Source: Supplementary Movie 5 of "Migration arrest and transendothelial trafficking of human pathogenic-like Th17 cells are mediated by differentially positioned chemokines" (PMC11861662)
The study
The authors sort human blood CD4+ T cells into subgroups by their surface chemokine receptors CCR6 and CCR2, perfuse them over cultured endothelial cells in flow chambers, and ask how chemokine receptors contribute to the way T cells interact with a vessel-like cell layer.

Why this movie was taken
It is the example for one of five subgroups compared without inhibitors: CCR6+(high)CCR2+ CD4+ T cells from a healthy donor. The cell layer is human umbilical vein endothelial cells (HUVECs) plated at confluence on fibronectin and pretreated with TNF-α (40 ng/mL, 18–20 h). Single panel, grey-scale DIC, 20× objective, no fluorescent marker; T cells and HUVECs are not labelled in the frames. T cells are perfused at 37 °C at a shear stress of 0.75 dyne/cm² for 4 min, then 3 dyne/cm² for 16 min. The methods give acquisition at four frames per second; this file has 99 frames over about 20 min by the printed clock (h:min:s), so about 12 s apart. Scale bar 50 µm.

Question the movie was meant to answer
How do T cells of this subgroup behave when they meet the activated endothelial layer under flow, and where do they end up relative to it?

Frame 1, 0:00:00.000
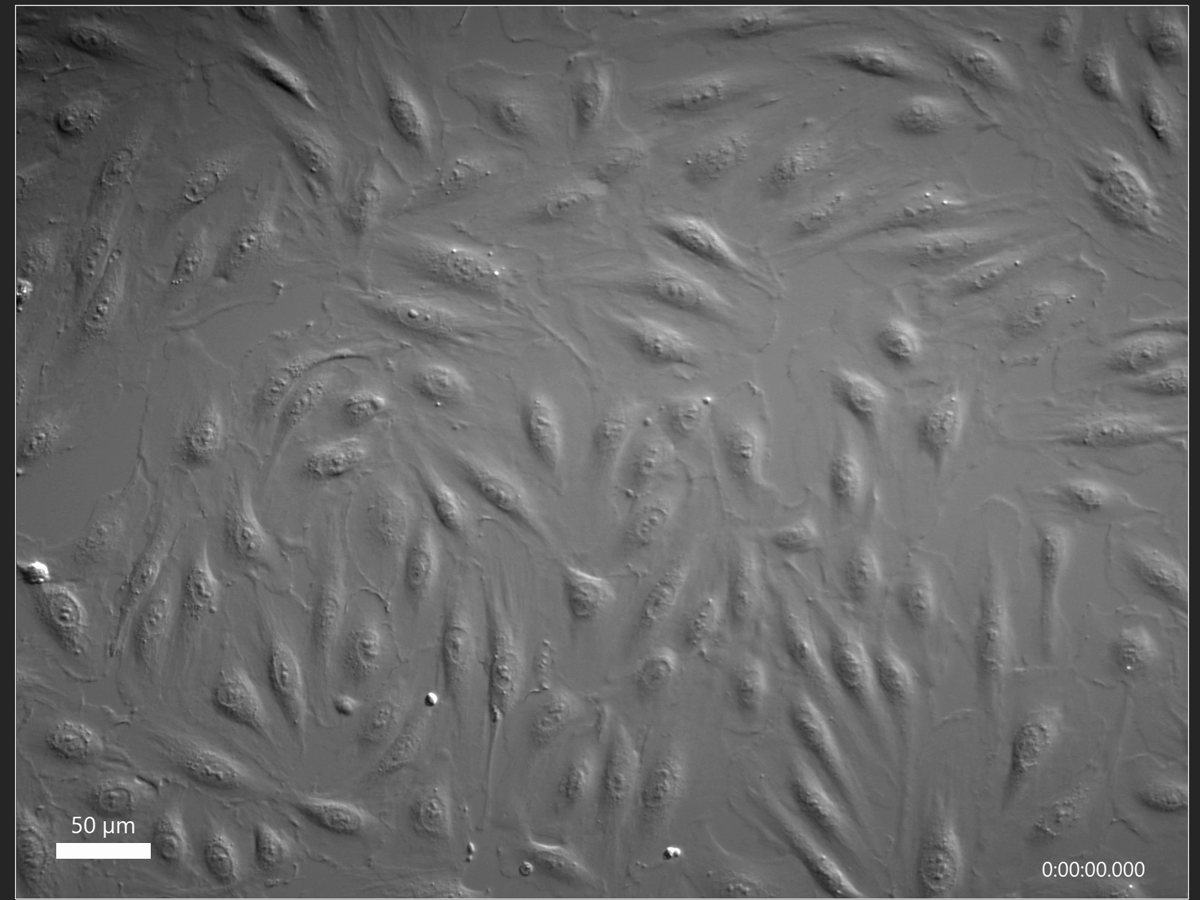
The system is a model of an inflamed vessel wall: a HUVEC layer that CCR6+(high)CCR2+ CD4+ T cells will meet under flow. In other work, TNF-α makes endothelial cells display E-selectin, VCAM-1 and ICAM-1 and produce chemokines, including CCL2, the main CCR2 ligand, and CCL20, the CCR6 ligand. Selectins and VCAM-1 slow passing T cells; chemokine signalling then activates LFA-1 and VLA-4 integrins, so the cells arrest, spread, crawl and may squeeze through the layer. Low shear for 4 min lets cells accumulate, and 3 dyne/cm² then tests how firmly they hold. The experiment asks which steps this subgroup completes.

For now the endothelium is essentially without T cells. The HUVECs are spread thin, thickest around their oval nuclei with visible nucleoli, and many are elongated in locally aligned groups, a shape consistent with TNF-α activation. Fine lines between some of them probably mark overlapping cell borders; the smooth areas are probably thin cytoplasm rather than gaps, though DIC cannot prove it. The few small refractile bodies are probably debris or dying cells, although an early T cell cannot be excluded. DIC contrast follows optical-path gradients, so rounded T cells on top should stand out brightly, and cells flattened beneath the endothelium should look dimmer.

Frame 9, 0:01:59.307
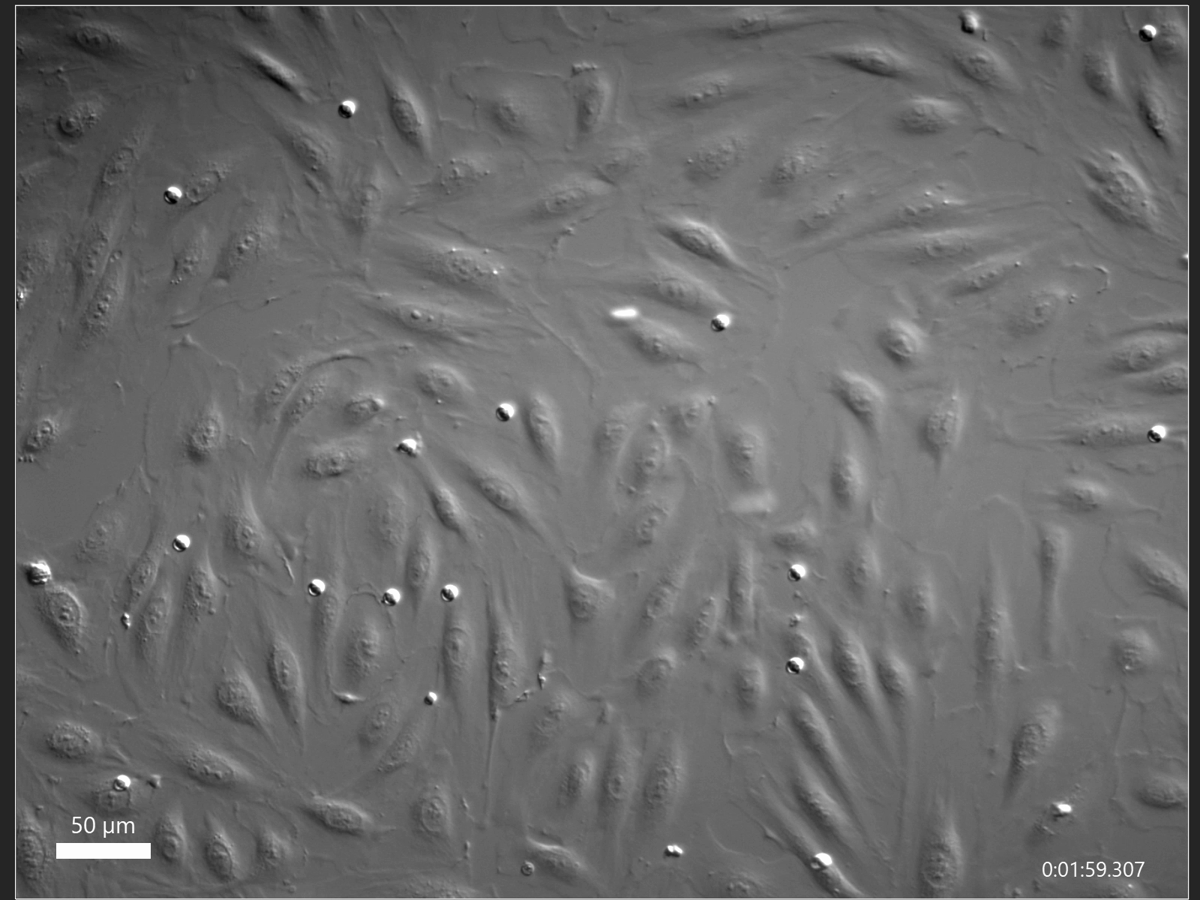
The T cells have arrived and are being captured by the activated endothelium: from none at the start, roughly 16 now sit on it. Cells streaked by their own motion are still passing. A few captured cells shift 10–20 µm in the same direction between successive views and at least one of these then stops, which suggests slow rolling or sliding before firm arrest, with selectins and VCAM-1 probably braking. Capture is not always final, since some cells held in one view are gone from that spot in the next.

Most arrested cells are still round and bright, so they lie on top of the HUVECs. The earliest have begun to change: one caught by about 45 s stayed in place and became irregular, with small protrusions, within about a minute. That speed fits integrin activation and actin polarisation, plausibly triggered by endothelial chemokines through CCR2 or CCR6, though receptor use cannot be read here. No cell has clearly gone beneath the layer, and the endothelium looks unchanged.

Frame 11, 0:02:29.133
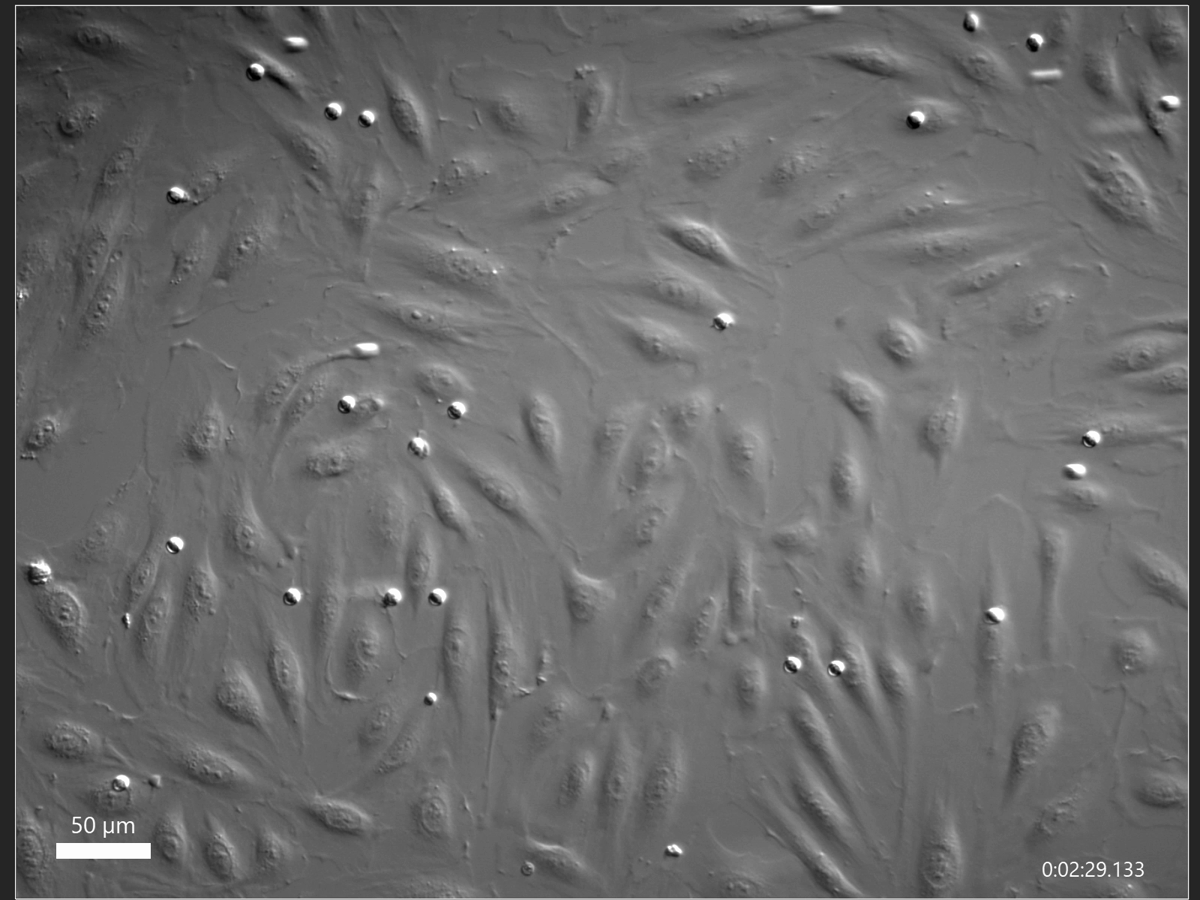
Capture continues at low shear, and several T cells now show rolling giving way to arrest. Near the centre-left cluster, what is most likely one cell travels about 25 µm downstream in the first 15 s and then holds still. Two others stop after about 13 and 7 µm, while another slows from roughly 26 to 9 µm per 15 s. Such braking fits selectin and VCAM-1 bonds being reinforced as chemokine signals activate integrins, though neither is visible here. Capture remains reversible: some round cells leave their spots while new ones land, so the attached total rises only modestly, to roughly 20.

The cells held longest are changing shape in place. One that was round now has ragged edges, and the earlier irregular cell has rounded up again while shifting about 5 µm against the flow. That is probably protrusion and retraction by a polarising cell, perhaps the start of crawling. All attached cells still look bright, so none has clearly passed beneath the unchanged endothelium.

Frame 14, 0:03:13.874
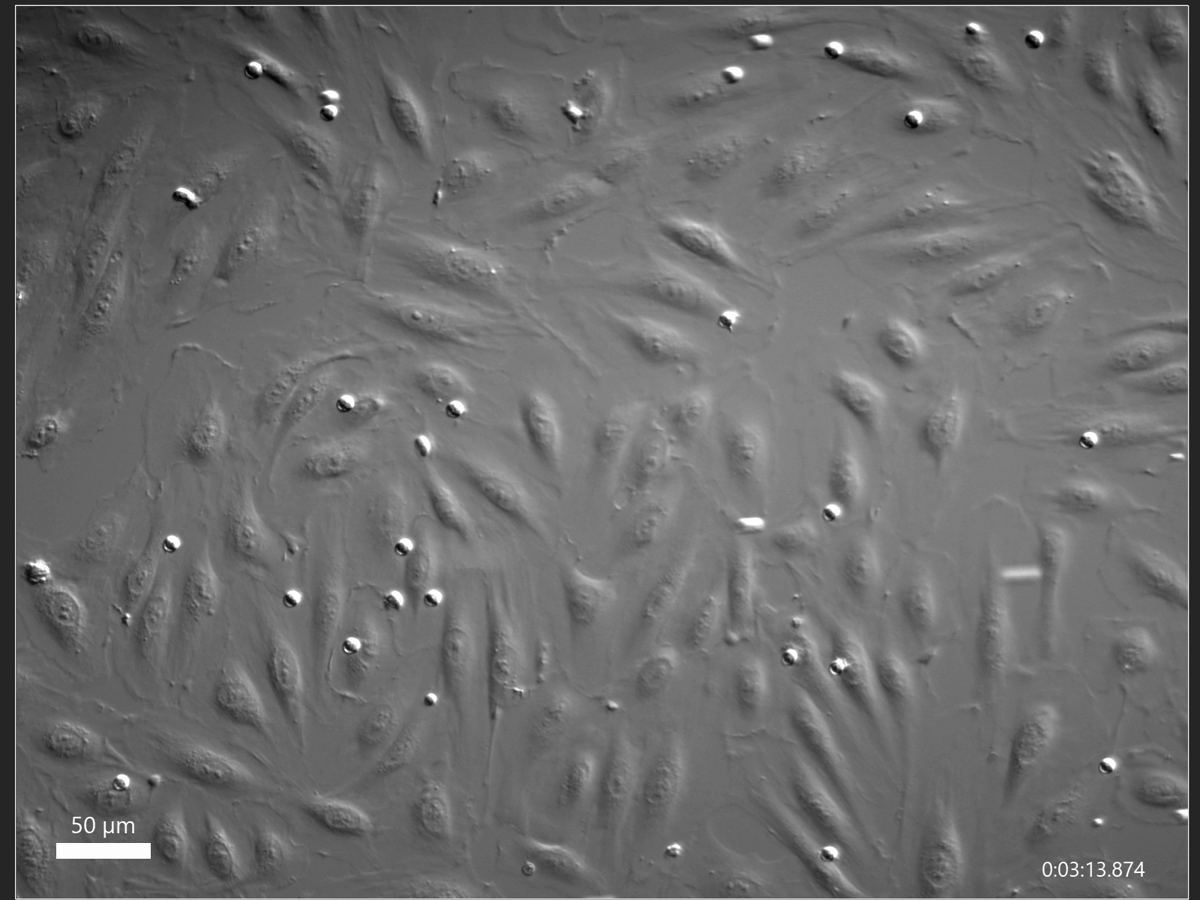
The endothelium is still capturing T cells at low shear, and more of those already held are polarising. Attached cells have risen from roughly 20 to about 25. One new arrival between right-hand HUVECs appears to have slowed from a motion-blurred pass to a sharp, round body about 40 µm farther along the flow, probably the same cell. Meanwhile at least three cells held on the right at the start have gone, so early bonds can still fail.

Firm arrest is leading quickly to shape change. One cell landed near the top by 2:44 and was ragged within about 30 s. The long-held upper-left cell stretched to roughly 15 µm, its centre moving about 4 µm against the flow, and a cell in the lower-right pair grew protrusions. Flow alone would not extend a cell upstream, so this probably reflects actin-driven spreading; LFA-1 on ICAM-1 supports upstream crawling in other work.

An upper-right cell held since about 0:45 goes further: by 3:13 its bright body has shrunk to a cap, and a dim, low lobe has appeared next to it, toward a HUVEC nucleus. This may be a leading edge slipping under the endothelium, or a flat lamella on top. The other spreading cells remain bright.

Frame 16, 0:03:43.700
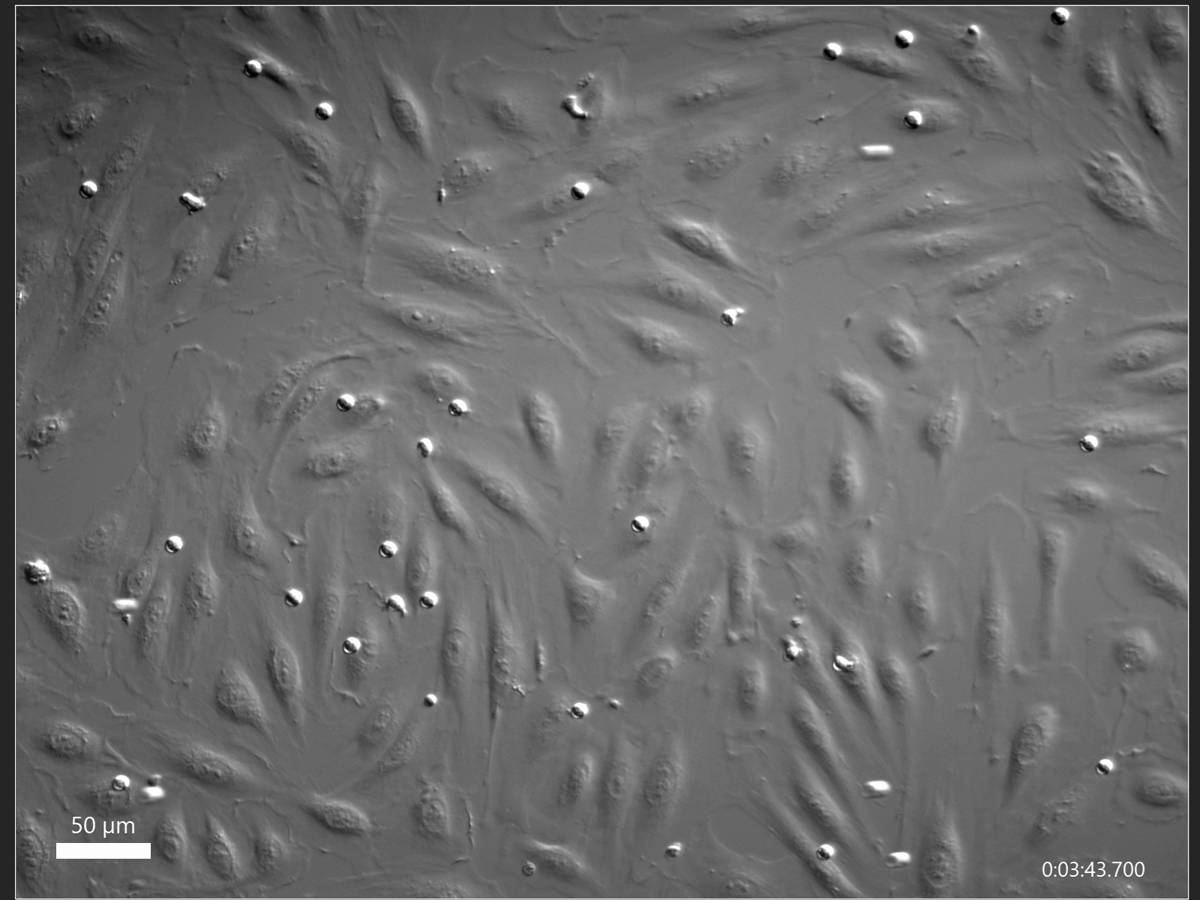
The captured T cells are splitting into two behaviours: arrested cells polarise and begin to crawl, while newer or weakly held cells stay round and slip or detach. The upper-left irregular cell has moved another 5 µm or so, largely against the flow, in two successive steps. This second upstream shift strengthens the case for crawling, probably actin-driven and integrin-anchored, over simple shape fluctuation. In the lower-right pair, the previously round cell becomes ragged and then lobed within 30 s while its neighbour broadens. A cell in the centre-left cluster extends into a hook.

The upper-right cell with the dim lobe keeps changing: its bright part is now about half its starting area and sits like a bead on the low body. A cell passing under the endothelium with its rear still above would look like this, so transmigration may already be starting at low shear.

Nearby, in the centre-left cluster, a round cell slides about 8 µm downstream. Another to the right slips a similar distance in 15 s and then leaves that spot, and a cell held on the left at 3:28 is gone by 3:43. New arrivals slightly outnumber losses, leaving just under 30 attached. The other spreading cells remain bright, with no sign of crossing.

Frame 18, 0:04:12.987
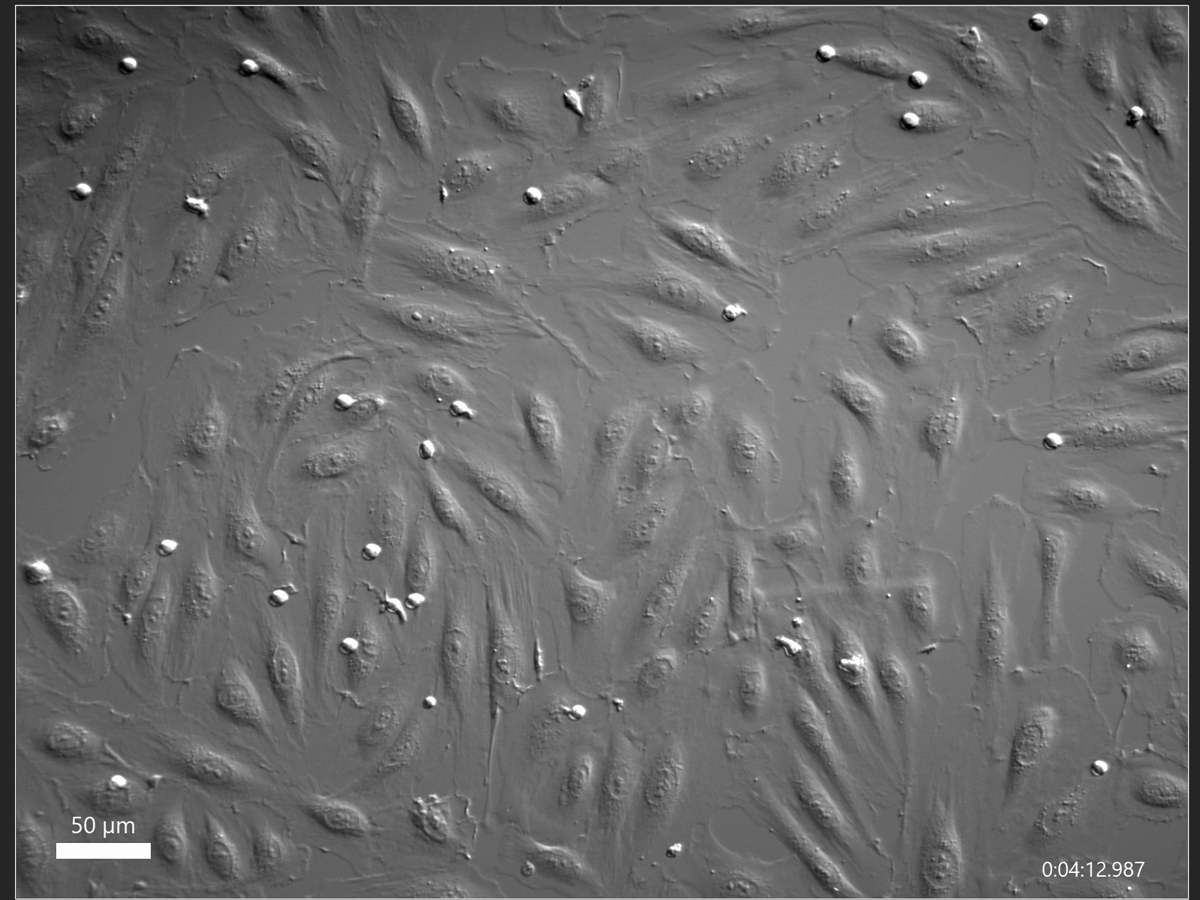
The shear step has just begun testing the bonds: a passing T cell now blurs into a faint streak several times longer than before, as expected from a roughly fourfold rise in force after 4 min. Many round cells that held still up to 3:58 then slip downstream together, several by 4–8 µm and one on the right by about 18 µm, while the HUVECs stay in place. Most re-arrest or remain attached, probably because stretched tethers and integrin bonds take up the load.

The polarised cells hold better: the ragged upper-left cell, the hooked one in the centre-left cluster and the lower-right pair barely move, fitting a larger integrin-anchored contact. The low upper-right body also stays put as the flow rises, its bright bead drawn out into a thin edge. A cell already partly beneath the endothelium would be shielded in this way, though a flattened cell would feel little drag too.

A few round cells have left their spots, some before the step, but recent arrivals partly offset them, leaving roughly 27 attached. A focus shift sharpens the endothelium and alters T-cell contrast, so brightness in this view alone cannot settle who has crossed.

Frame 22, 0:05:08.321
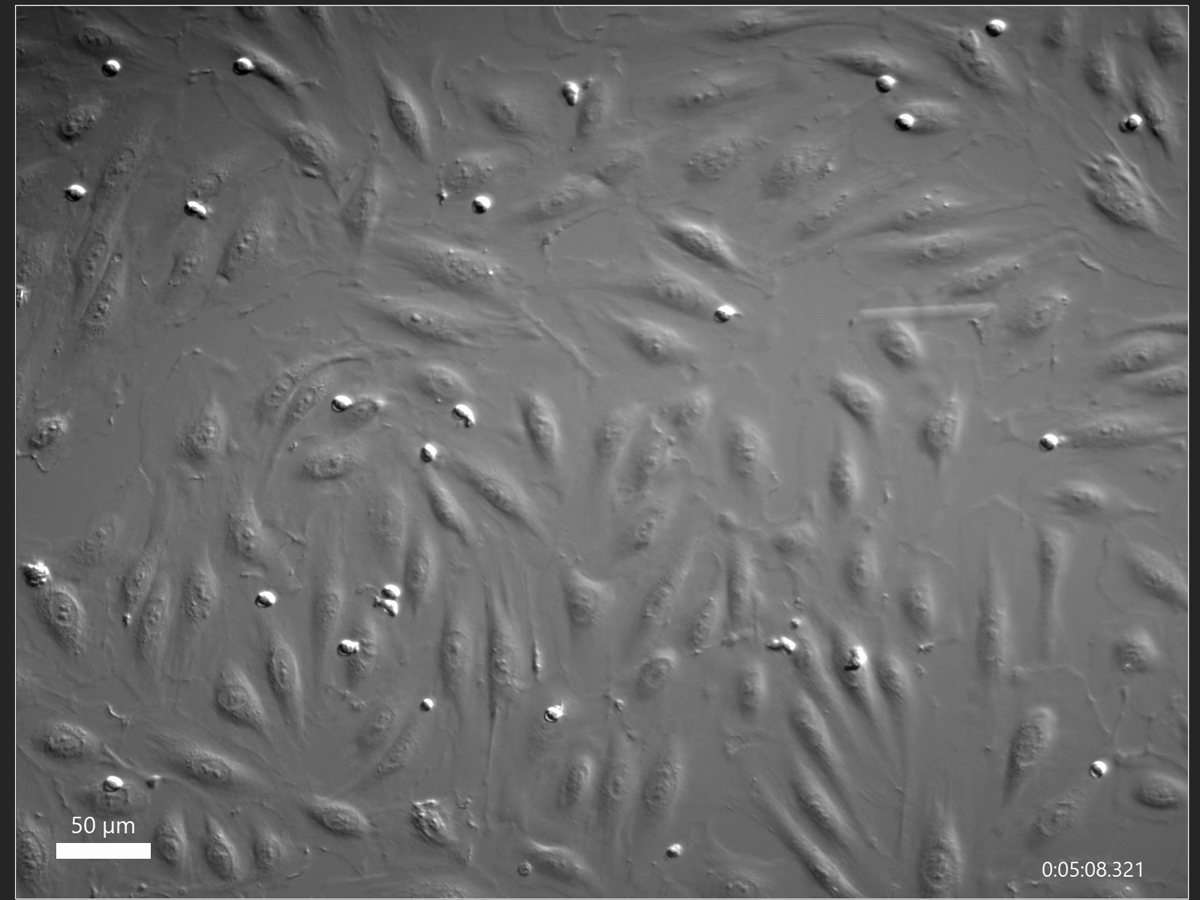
The sustained higher shear is now sorting the T cells by bond strength, and capture no longer makes up for losses. Three round cells detach: one in the centre-left cluster by 4:40, one farther left by 4:54, and one at the upper right after sliding about 20 µm. With no clear new arrest, about 24 bright cells remain of about 27, and passing cells only streak by. Bonds probably have too little time and face too much force to catch new cells.

Other round cells creep downstream without letting go. One near the top centre covers about 27 µm in 4–8 µm steps, consistent with adhesions breaking at the rear and re-forming ahead. Polarised cells mostly hold: the upper-left one stays put, and an elongated cell in the centre-left cluster shifts about 3 µm against the flow, probably early crawling. Two extended cells become more compact, so spreading remains reversible.

The low upper-right cell has now lost its bright cap altogether and lies as a dim, lens-shaped body against a HUVEC nucleus. With focus restored and neighbouring T cells bright, this is the first probable transmigration, about four and a half minutes after the cell arrived, though flattening on top cannot be excluded.

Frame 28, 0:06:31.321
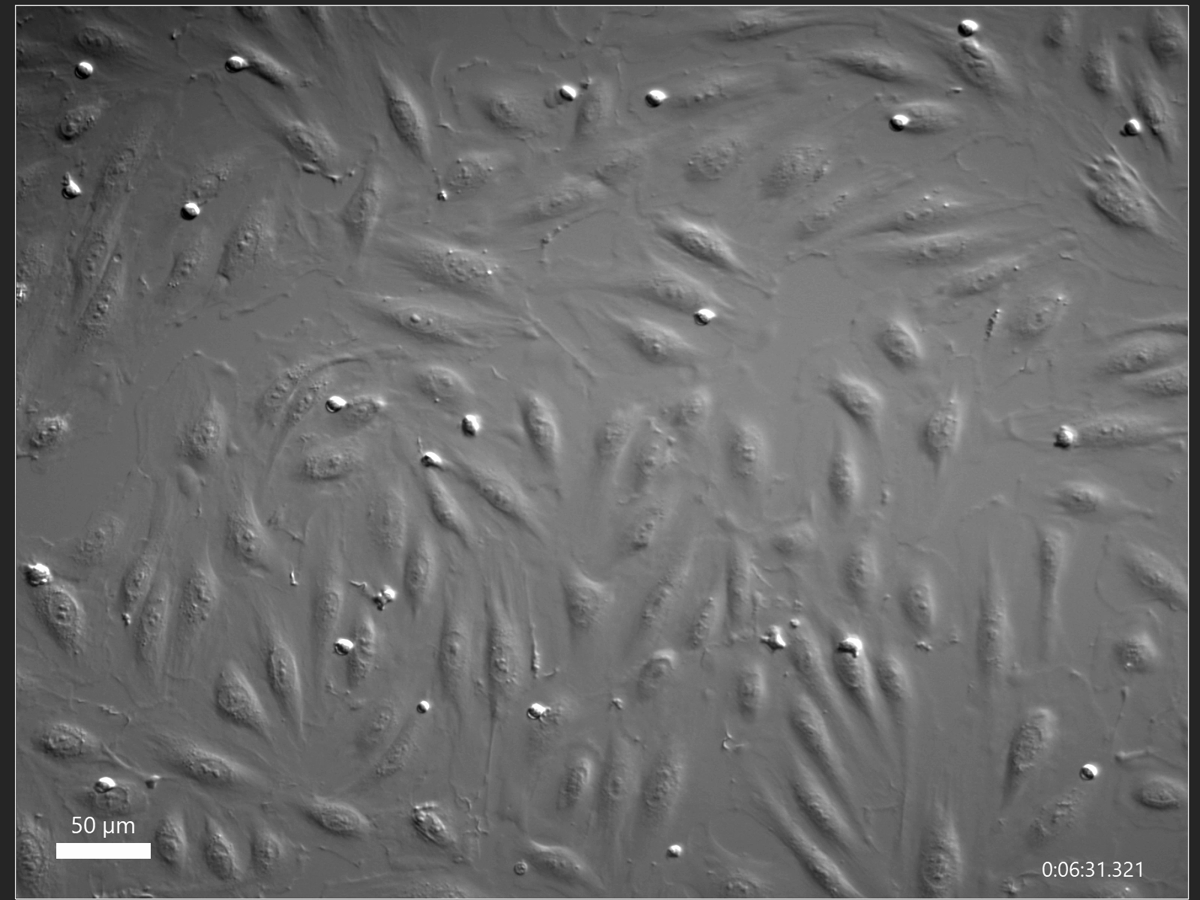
Higher shear keeps removing weakly bound T cells, while firmly adherent ones crawl and a second one probably begins to cross. About 21 bright cells remain of 24. A round cell left of centre is gone by 5:22. By then one of the pair below the centre-left cluster has probably slid about 60 µm into another round cell; the two turn around each other for about 30 s, then move downstream separately and are gone by 6:31. Contact probably added drag, or both were weakly bound. Attachment can still recover: what is probably one upper-right cell slips nearly 90 µm by 5:49, then slows and almost stops, as if new bonds were catching it.

By contrast, a cell near the right edge becomes irregular and advances about 8 µm against the flow, while the hooked centre-left cell shifts about 4 µm. Upstream displacement requires active traction, probably actin-driven with LFA-1 gripping ICAM-1.

At the top centre, a firmly held cell pushes out a dim, low lobe, faint at 5:36 and clear by 6:17, while its body stays bright. The lobe's lack of relief suggests a leading edge sliding under the endothelium. The earlier dim upper-right cell creeps over or under its HUVEC nucleus, so it is alive and motile.

